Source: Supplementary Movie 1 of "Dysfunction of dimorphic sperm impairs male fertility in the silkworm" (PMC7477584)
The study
Male silkworms (Bombyx mori) make two kinds of sperm, eupyrene (with a nucleus) and apyrene (without one). The authors use CRISPR/Cas9 to disrupt the genes BmSxl or BmPnldc1 in males, and follow both kinds of sperm in the testis, the male ducts and the female reproductive tract.

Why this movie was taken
It is the wild-type reference for the later movies of mutant matings. Wild-type females were mated with wild-type males (4 h in the dissection experiments described) and the bursa copulatrix, the female chamber that receives the sperm, was dissected. The movie shows its contents in a single greyscale panel, apparently unstained transmitted light; no fluorescent marker is mentioned. Scale bar 100 µm, so the field is roughly 670 µm wide. No clock is printed, and the frame interval and real duration are not stated.

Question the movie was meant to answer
What do sperm from a normal male look like in the bursa copulatrix, and do they move, and if so how?

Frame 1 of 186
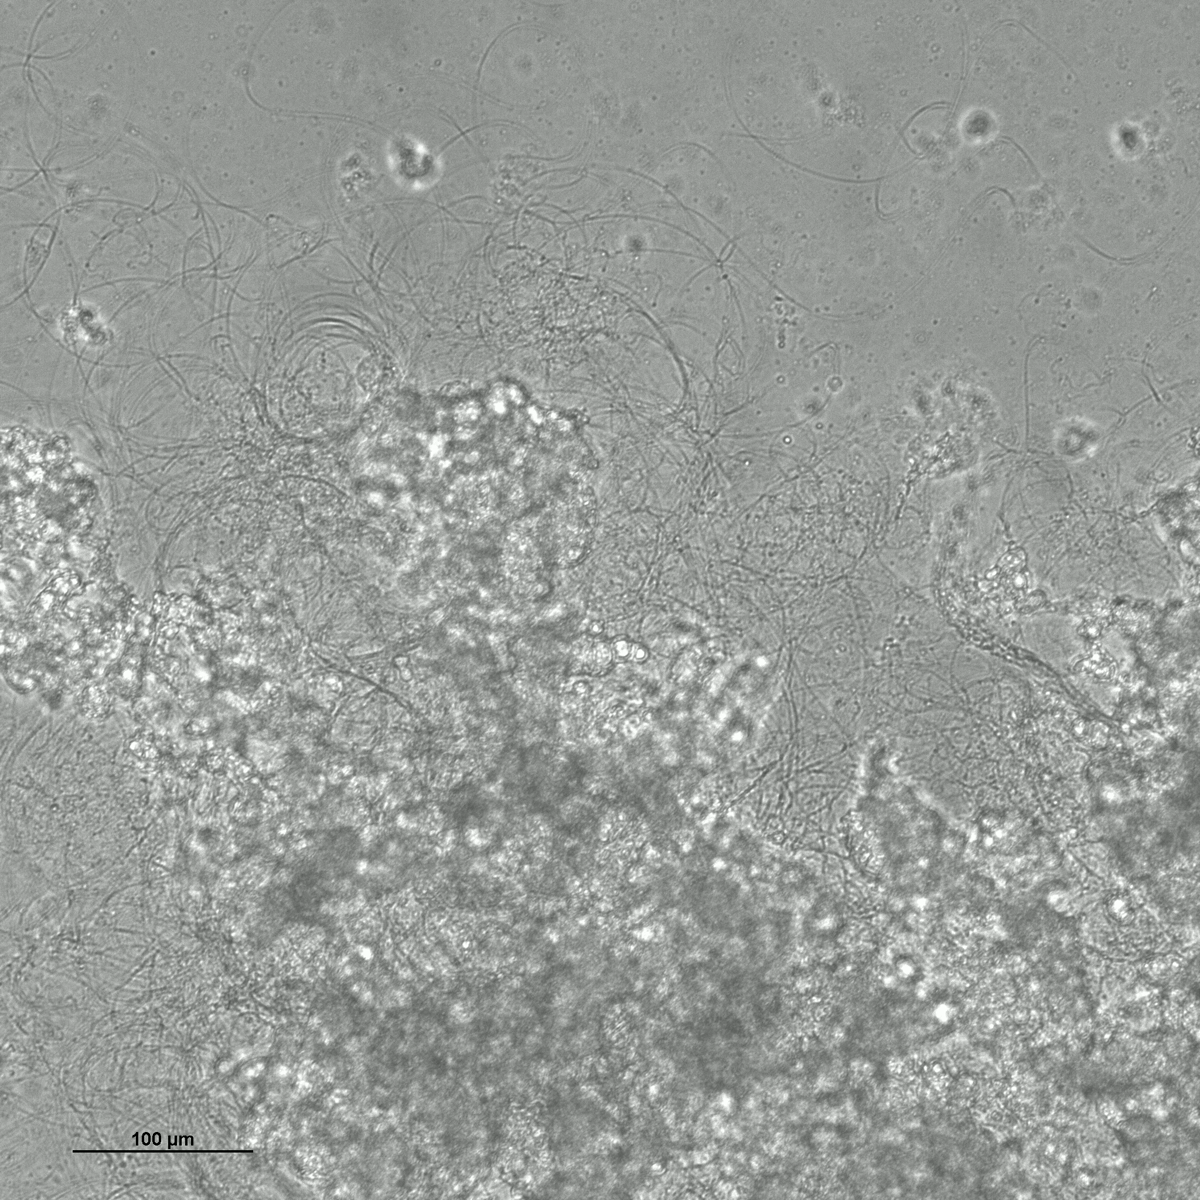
In the bursa copulatrix of the mated female, the male's ejaculate is a mixture of two sperm types and seminal secretions, normally packaged in a spermatophore. Eupyrene sperm carry the nucleus and fertilise the egg. Apyrene sperm lack one, but other silkworm work shows that eupyrene sperm need them to reach the spermatheca. Eupyrene sperm leave the male still bundled, and the bundles come apart in the bursa (PMC8970482), within about 30 min in one report (PMC8867212). The prostatic protease initiatorin starts apyrene motility and frees the eupyrene sperm (PMC10926456), and apyrene thrashing is thought to stir the contents.

Here many sperm are already separate, and they come in two forms. Thicker, smooth filaments lie in wide arcs, singly in the open fluid or nested in a coil about 40 µm in radius. Thinner, fainter filaments with tight bends, roughly 10 µm across, lie in the meshes around the clumps and, in a few places, alone in the open fluid. In the companion bursa movies, the mating with ∆BmSxl males, which lack normal apyrene sperm, shows smooth arcs, and the mating with ∆BmPnldc1 males, whose eupyrene sperm fail, shows thin bent filaments. The arcs are therefore probably eupyrene and the thin filaments apyrene, although nothing is stained. The thick cord may be aligned sperm or a strip of secretion. The granular mass is probably secretion and spermatophore contents, perhaps with bursa tissue.

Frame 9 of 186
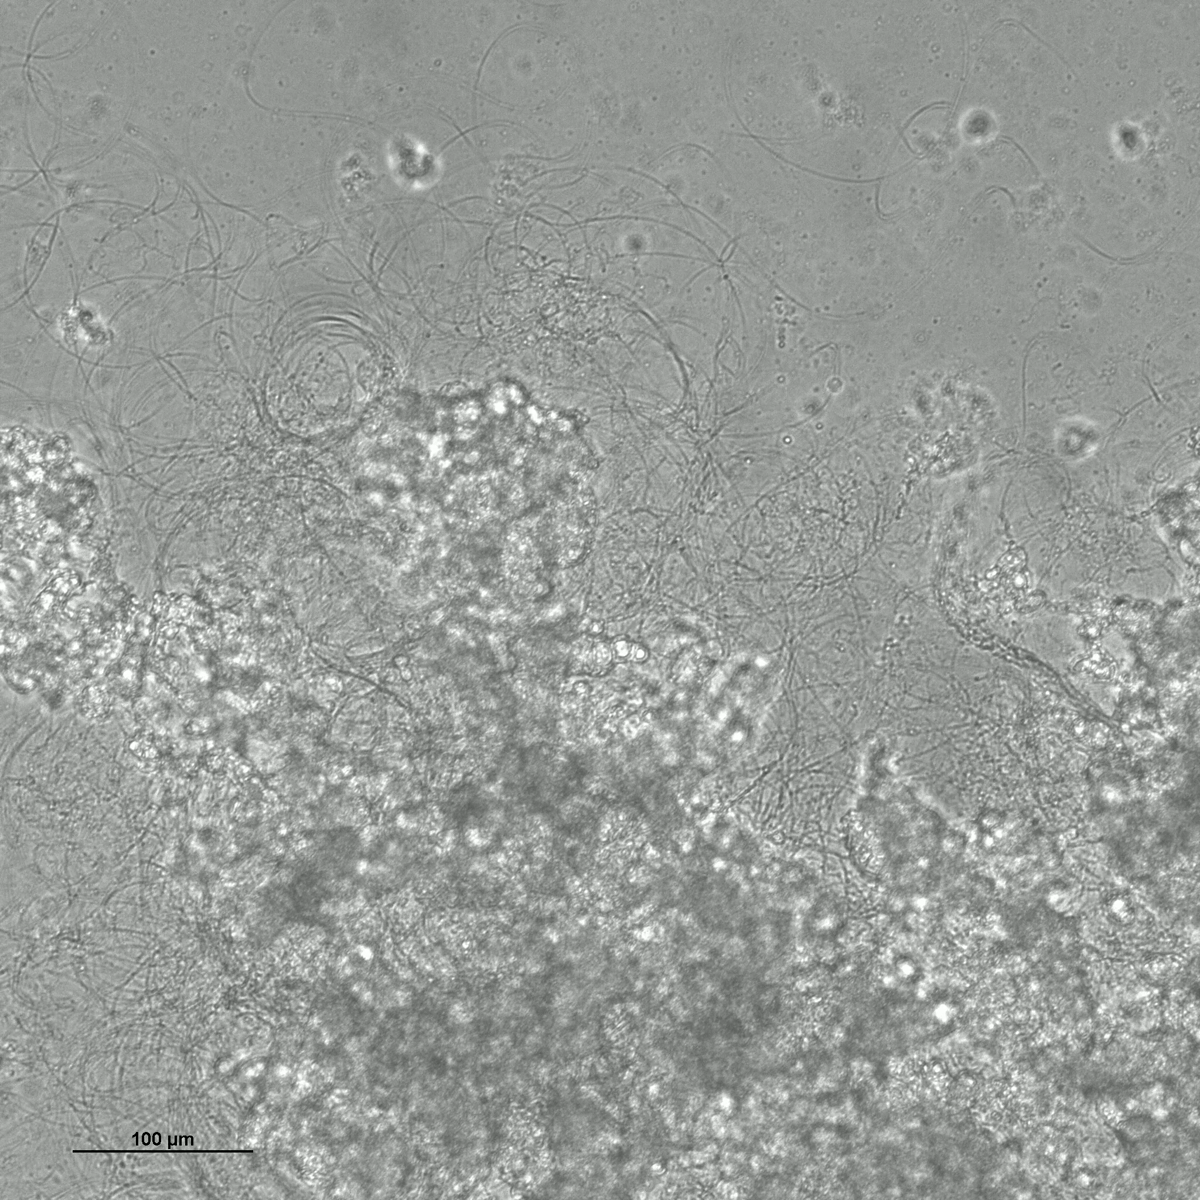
Some of the sperm are motile, and they are the thin, tightly bent ones. In the meshes between the granular clumps and beside the coil, filaments have changed their curves and crossings, while the clumps, the loose globules and the thick cord have stayed put. Flow or drift would have carried those too, so the bending is probably active: dynein motors sliding microtubules along the axoneme of each flagellum. Neighbours tangled in the mesh may be moved passively, but that cannot explain every case, because a thin sperm lying alone in the open fluid beside a loose globule also changes from a smooth arch to a kinked one. The sperm shift in place rather than travelling, perhaps because they are held at one end.

The smooth, thicker arcs in the same fluid stay put, as do the nested arcs of the coil. Sperm form, rather than crowding, therefore goes with movement. This fits apyrene sperm as the movers, and other work describes eupyrene sperm as starting later and swimming slowly (PMC10926456). All the change falls in the last few images, since the opening frames repeat one picture. With the real interval unknown, beat frequency cannot be judged.

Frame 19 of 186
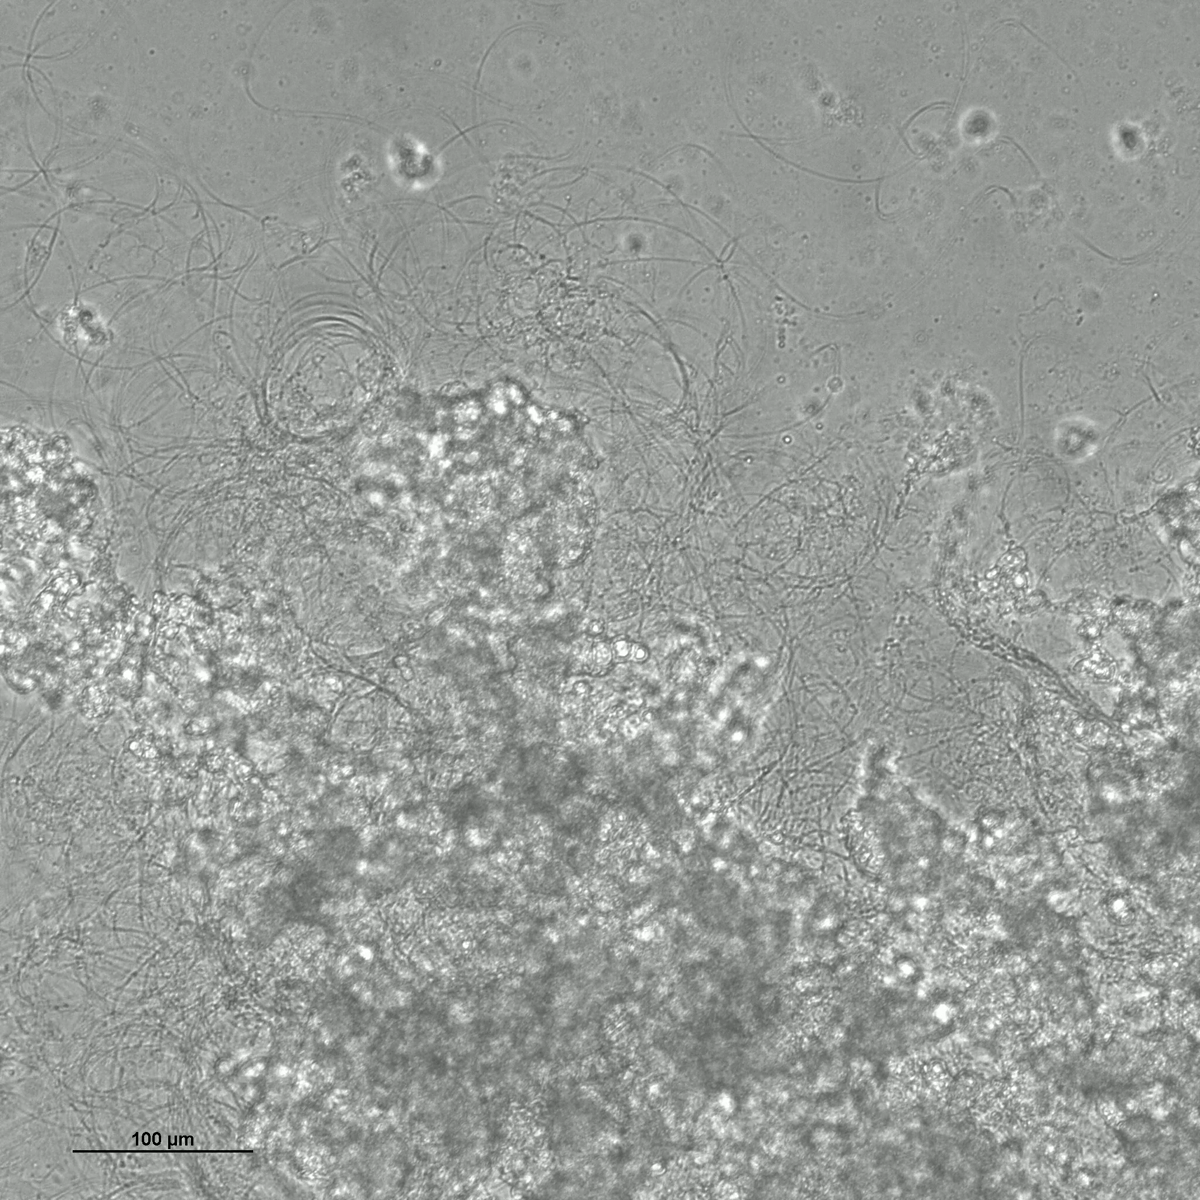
The motile sperm keep bending within the tangle, and beside the thick cord some of them line up. During the interval, filaments in this pocket come to lie along one another as a thin, uneven line beside the granular mass. The cord and the clumps hold their positions, so bulk flow is an unlikely cause. The local alignment rises by about a third, but the other meshes of thin sperm rise and fall in alignment by as much without a cord or edge beside them. Chance overlap of many flagella beating in a crowd is therefore enough to explain the line, and contact or shared fluid flow between neighbours is possible but not required.

The thin sperm beside the coil, above the large clump and in the mesh above the cord are just as busy. The single thin sperm beside the globule has become wavy along its length, so bending needs no crowd. The coil's nested arcs and the smooth arcs in the open fluid barely change. The wild-type ejaculate is therefore stirring locally, with no clear net travel.

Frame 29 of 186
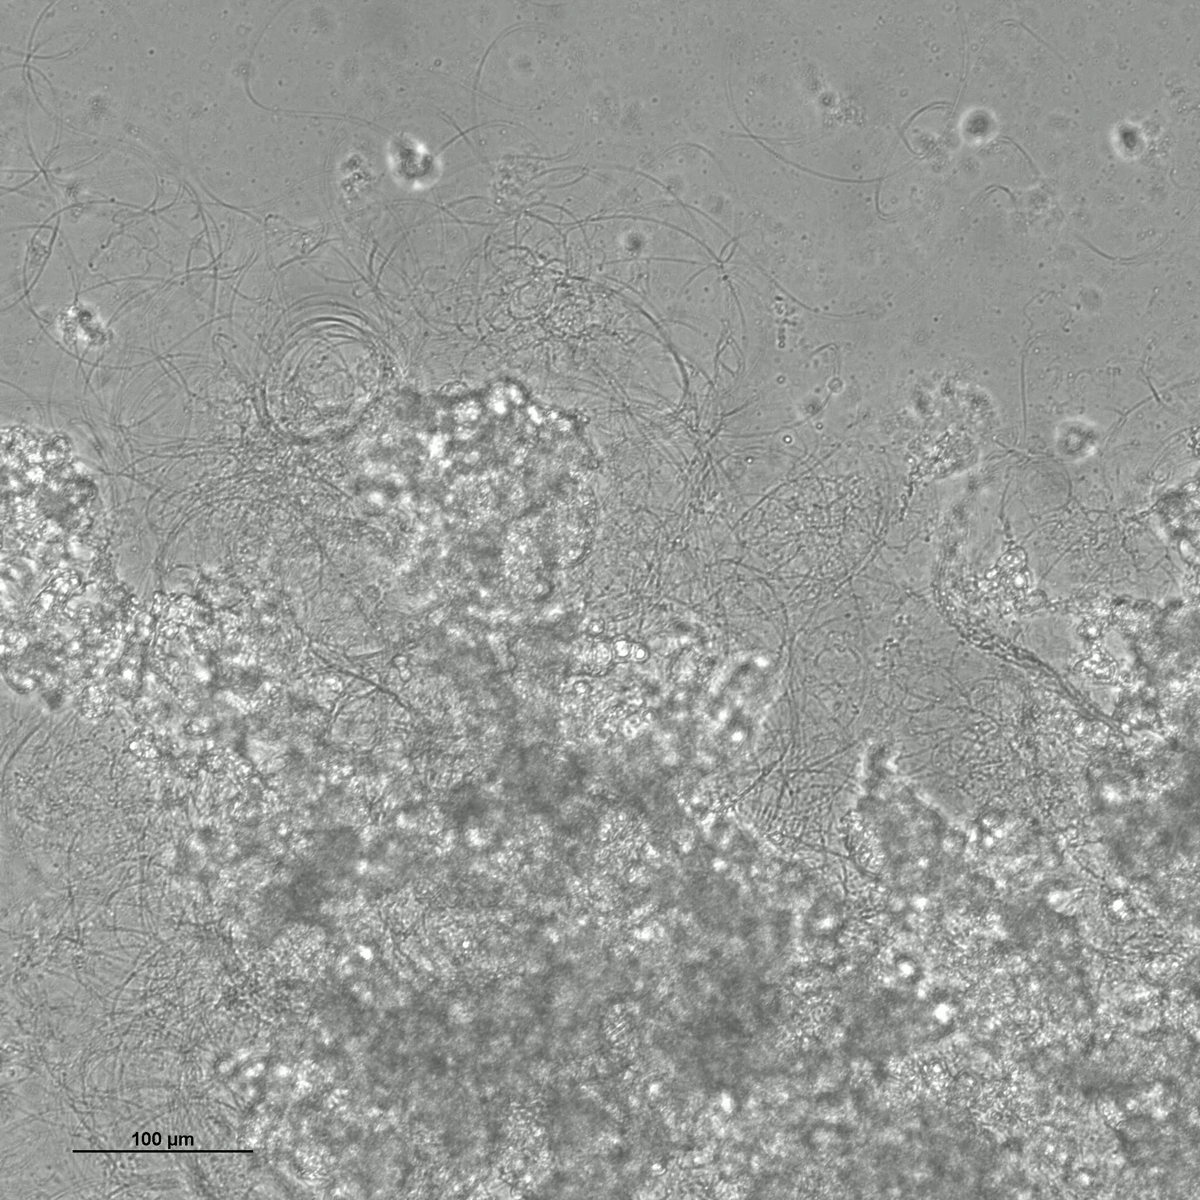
The line of sperm beside the thick cord loosens, so the alignment was passing. Its filaments are still partly lined up midway through the interval and lie as a loose mesh by the end. These sperm were therefore probably not glued together or joined in a lasting bundle. Most likely, flagella that briefly lay side by side went on beating and crossed again. Sperm moving out of the focal plane could account for part of the loosening.

Meshes elsewhere gain and lose alignment to the same degree, so a single gathering and loosening here does not show a group movement or a rhythm. The adjacent cord stays compact and in place, suggesting stable packing or attachment there. Thin sperm between the clumps keep shifting, and the single one by the globule now forms a rounded arch with a hooked end. The coil and the smooth arcs in the open fluid hold their shapes. The ejaculate is still being stirred without visible net transport.

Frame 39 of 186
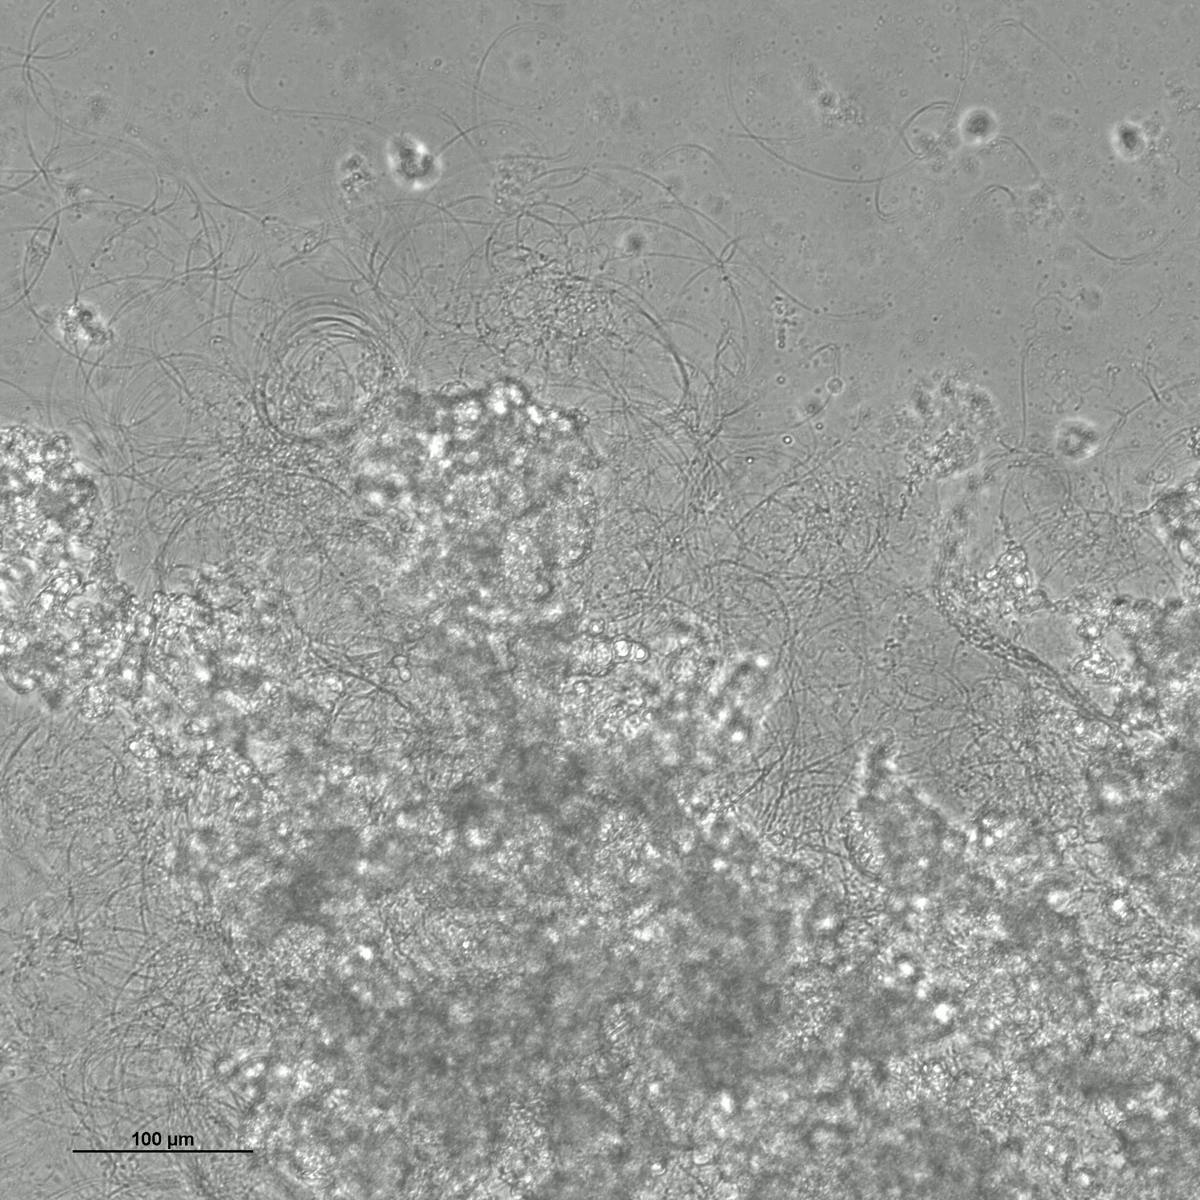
The motile sperm keep bending within the tangle, but the group beside the thick cord does not gather again. Across that pocket, and in the mesh between it and the large clump, filaments keep changing their curves and crossings while staying spread as a loose network. The activity therefore outlasts the earlier strand, which supports the idea that alignment was a passing state rather than a requirement for movement. Probably each flagellum beats largely out of step with its neighbours here, so their pushes partly cancel. A slow group rhythm remains possible, as the next gathering may simply not have come yet.

The cord, the clumps and even the small granules lying in the pocket keep their places, which again argues against bulk flow. Those granules may be stuck to the glass or caught in secretion, so they cannot show how well the surrounding fluid is mixed. The coil and most single sperm in the open fluid remain nearly still.

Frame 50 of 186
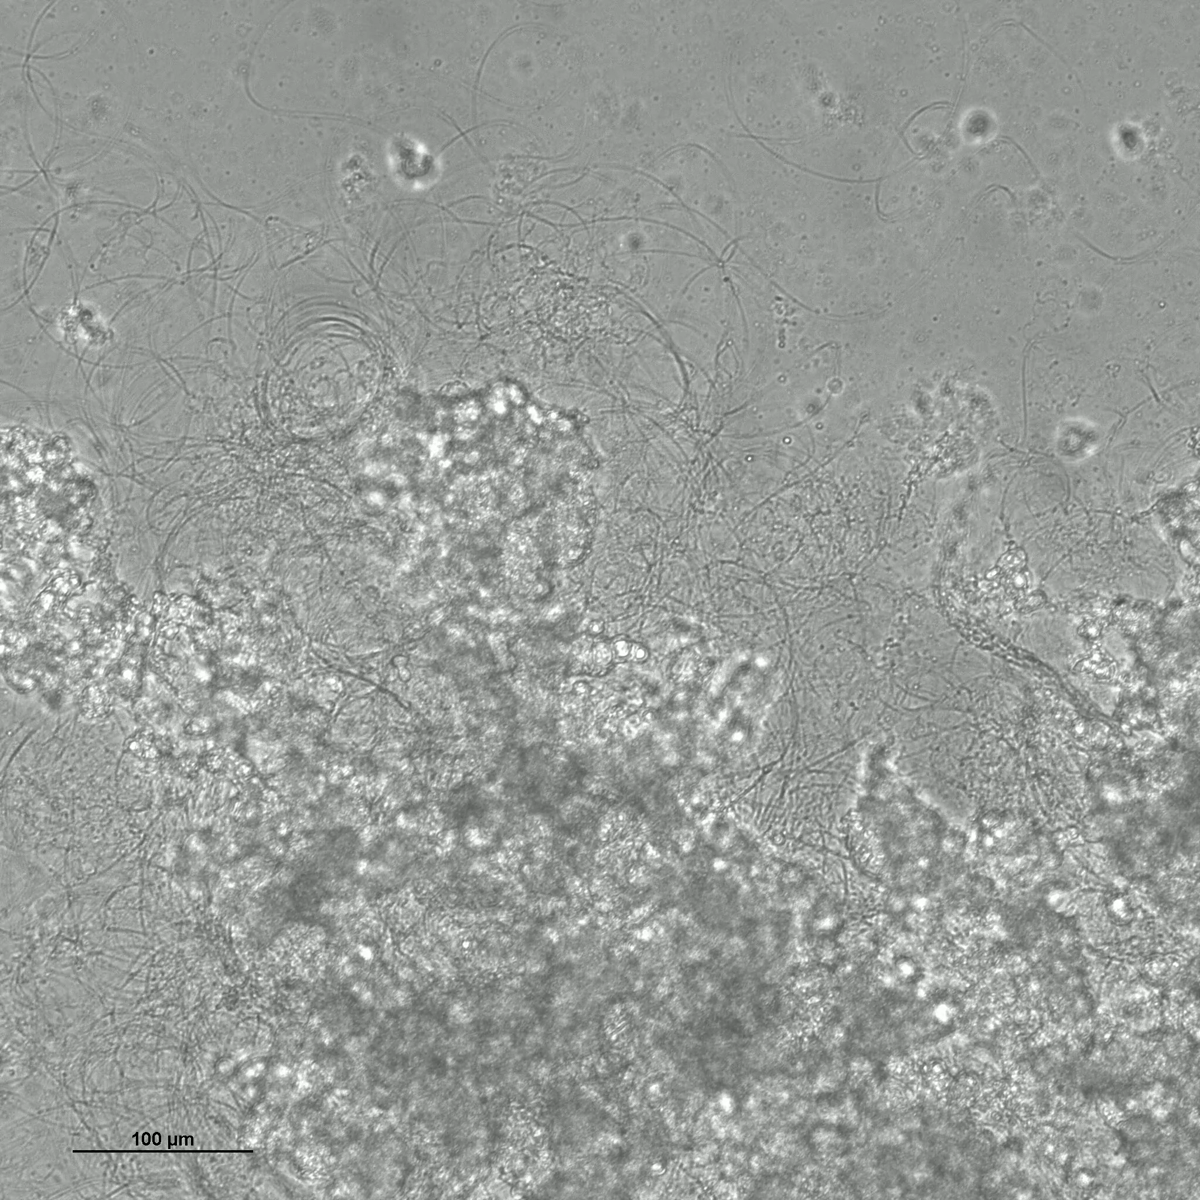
The motile sperm keep beating without obvious loss of vigour, and their local arrangement is still turning over. Beside the granular material below the cord, thin filaments line up again late in the interval, to nearly the degree of the first gathering. With the other meshes changing their alignment as much, this still looks like chance overlap in a crowd and does not establish a group rhythm. Along the flank of the central clump the filaments keep the same general direction while exchanging details.

Sustained bending means the axonemal dyneins still have ATP. In other silkworm work, initiatorin starts a cascade that releases arginine from seminal proteins, which sperm use to feed the Krebs cycle (PMC10926456). Such fuel may be supporting the beating here, but the movie does not test it.

The single thin sperm near the globule tightens into an angular loop, while the smooth arcs beside it stay put. The cord, clumps and coil also hold, so movement remains local, without visible net travel.

